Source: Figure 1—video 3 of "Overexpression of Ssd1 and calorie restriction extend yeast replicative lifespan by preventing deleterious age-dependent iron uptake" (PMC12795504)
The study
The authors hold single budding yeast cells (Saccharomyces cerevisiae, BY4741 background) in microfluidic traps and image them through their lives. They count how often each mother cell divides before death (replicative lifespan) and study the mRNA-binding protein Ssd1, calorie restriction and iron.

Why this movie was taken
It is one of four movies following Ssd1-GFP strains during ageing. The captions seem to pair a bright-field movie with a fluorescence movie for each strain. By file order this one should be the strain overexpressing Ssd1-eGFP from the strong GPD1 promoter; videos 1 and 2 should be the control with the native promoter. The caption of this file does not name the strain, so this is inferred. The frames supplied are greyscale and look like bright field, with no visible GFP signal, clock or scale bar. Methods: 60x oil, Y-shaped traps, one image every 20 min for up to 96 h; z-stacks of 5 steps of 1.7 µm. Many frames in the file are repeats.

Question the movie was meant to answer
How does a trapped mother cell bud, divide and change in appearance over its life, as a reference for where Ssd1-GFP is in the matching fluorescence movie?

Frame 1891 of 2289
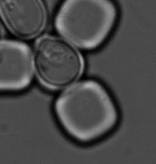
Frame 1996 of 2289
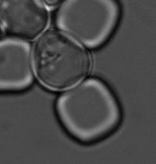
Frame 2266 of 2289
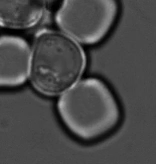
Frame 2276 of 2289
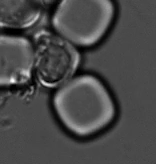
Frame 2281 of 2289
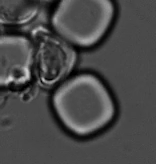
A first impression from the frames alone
One-step collapse with fresh material at one exit suggests a local wall rupture. Seen: the smooth, swollen cell at 2266 is a shrunken, coarsely granular mass at 2276, with a pale margin inside her outer edge. Ragged material absent before is now stuck to the pillar at the exit where she bulged, and by 2281 it includes small ringed bodies. Known: lysis under turgor follows local wall failure, and Ssd1 acts on wall-protein mRNAs. Inference: the wall failed at or near that exit. This is the flank where the opposite-side daughter grew earlier (about 1213 to 1305), so an old bud scar there may have been the weak point. The material could instead be passing debris, and the cause need not involve Ssd1.

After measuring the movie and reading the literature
Old trapped yeast cell collapses; debris appears beside
A swollen, trapped old yeast cell lost about 40% of its outlined area between two images while ragged material appeared at one exit, and the only other bright-field cell we could test (1 of 1, taken to be the normal-Ssd1 control) ended the same way with material at a different exit, so the death is ordinary and where the wall broke is unknown.

Three tests that the interpretation needs could not be made: no dye or scar stain shows where the wall opened, no matching GFP movie traces the main cell's contents, and imaging every 20 minutes hides the sequence. The breach site, the bud-scar link and any role of Ssd1 are therefore untested.

The observation itself holds. In one cell, between the images at 2265 and 2273, a smooth swollen mother shrinks by 43% by hand outline and becomes coarsely granular inside a pale rim. Ragged material appears at the lower-left exit in that same image, after 38 listed images without it, while the right exit stays clean. Two neighbouring 30-degree sectors of twelve show the strong rise. Some new material lies 30-50 pixels away and reaches the image edge, so it is not confined to the exit. A second contrast measure, just below the exit, was exceeded by an earlier image with no debris and should not be relied on.

The only other testable bright-field cell, the presumed native-promoter control, does the same (1 of 1): a 38% outline loss in one step with new material, but at the mouth. Its GFP above background drops 59% as fluorescent debris appears. Against a simple leakage reading, the debris is brighter than the mother had been and her signal then rises again, so autofluorescence may contribute. A third cell, seen in GFP only, fades over several images with no debris. Collapse with debris is thus seen in 2 of 3 cells.

Pillars appear to move inward at the collapse step in both bright-field cells. That would fit lost turgor, but the tracking boxes include part of the shrinking mother, which biases the measure in the same direction. I treat it as provisional.

Lysis is the best reading (about 85%). Opening at that exit is possible (about 35%), since contents from any breach might leave by an open gap. Foreign debris is a real rival, because similar debris sat on the same pillar from frame 1. The scar idea is not supported: debris lies opposite the mouth most daughters used in one cell, and at the mouth recent buds used in the other. An Ssd1-specific cause is disfavoured by the control, with one cell per strain and the main strain inferred.

No passage or figure I opened in the source paper describes the event. Bursting of oversized old yeast is already published (PMC5883977). What remains is an ordinary death, with pillar recoil as an untested lead.

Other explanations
1. Passing or adhered foreign debris arriving in the same interval: about 25%. For: ragged debris sits on the same pillar at the mouth from frame 1; new material also lies away from the mother. Against: coincidence in time in 2 of 2 bright-field cells.
2. Material from another cell, such as the upper-left neighbour: about 5%. It is still visible after collapse and on the other side, though only partly in view.
3. Permeabilised death with shrinkage but no wall opening, with or without foreign debris: about 15%. Video 4's cell (1 of 3) fits this better: mean 22.6, 20.2, 10.6, 6.6, 3.1 in successive images, no debris. No opening in the wall is resolved in the main cell.
4. Focus or stage artefact as the whole explanation: about 2%. The view shifts 2.7,3.6 px and pillar contrast rises from 0.160 to 0.179 at the step, but the 2213-2233 focus jumps gave no debris or relative pillar motion.
5. External pressure or flow pulse: about 5%; not testable with one trap per movie.
For the pillar recoil alone, contamination by the shrinking mother's edge is a live rival, about 35%.
Rivals 1-3 overlap, so the figures do not sum to one.

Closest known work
Nearest: PMC5883977 (opened, passages). Yeast including BY4741-derived haploids on agar; proposes a size threshold for ending reproduction and a larger one for death by bursting and lysis, seen in almost 90% of BMA64 diploids and many haploids of those strains. Same: swollen old mother, death by bursting after budding stops. Left as new: only the details of a trapped cell (debris at one gap; provisional pillar recoil).
PMC9444243 DetecDiv (opened, passages): trapped mothers are labelled dead on an unambiguous, very abrupt, one-frame change in contrast and appearance. Same: one-step death. Differs: no ejected material or breach site in passages read.
PMC5765204 (opened, passages): cell-wall mutants and budding lifespan in BY4741; no breach at scars in passages read.
PMC3493551 and PMC11657196 (opened, passages): microfluidic ageing devices; no matching terminal lysis found.
PMC10950784 (abstract opening only): membrane damage limits lifespan. PMC3897418, PMC8934651 (abstract openings only): Ssd1 and wall-protein mRNAs.

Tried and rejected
- Video 4 as GFP companion of the main cell: does not match.
- Finding a visible wall gap: not resolved in the two post-collapse images.
- Bud-scar mapping: scars not visible; exit history opposite in the two cells.
- Contrast just below the exit as a debris measure: image 1893 exceeds it without debris.
- Control GFP drop as proof of leakage: weakened by the mother's later rise and saturated debris.
- Pillar recoil as firm proof of turgor loss: downgraded because boxes overlap the mother. The earlier draft's 0.4 px bound for all twelve main steps was wrong: it is 0.3 px for 11 earlier steps and 0.7 px after collapse.
- First pillar-tracking run failed on a software argument.

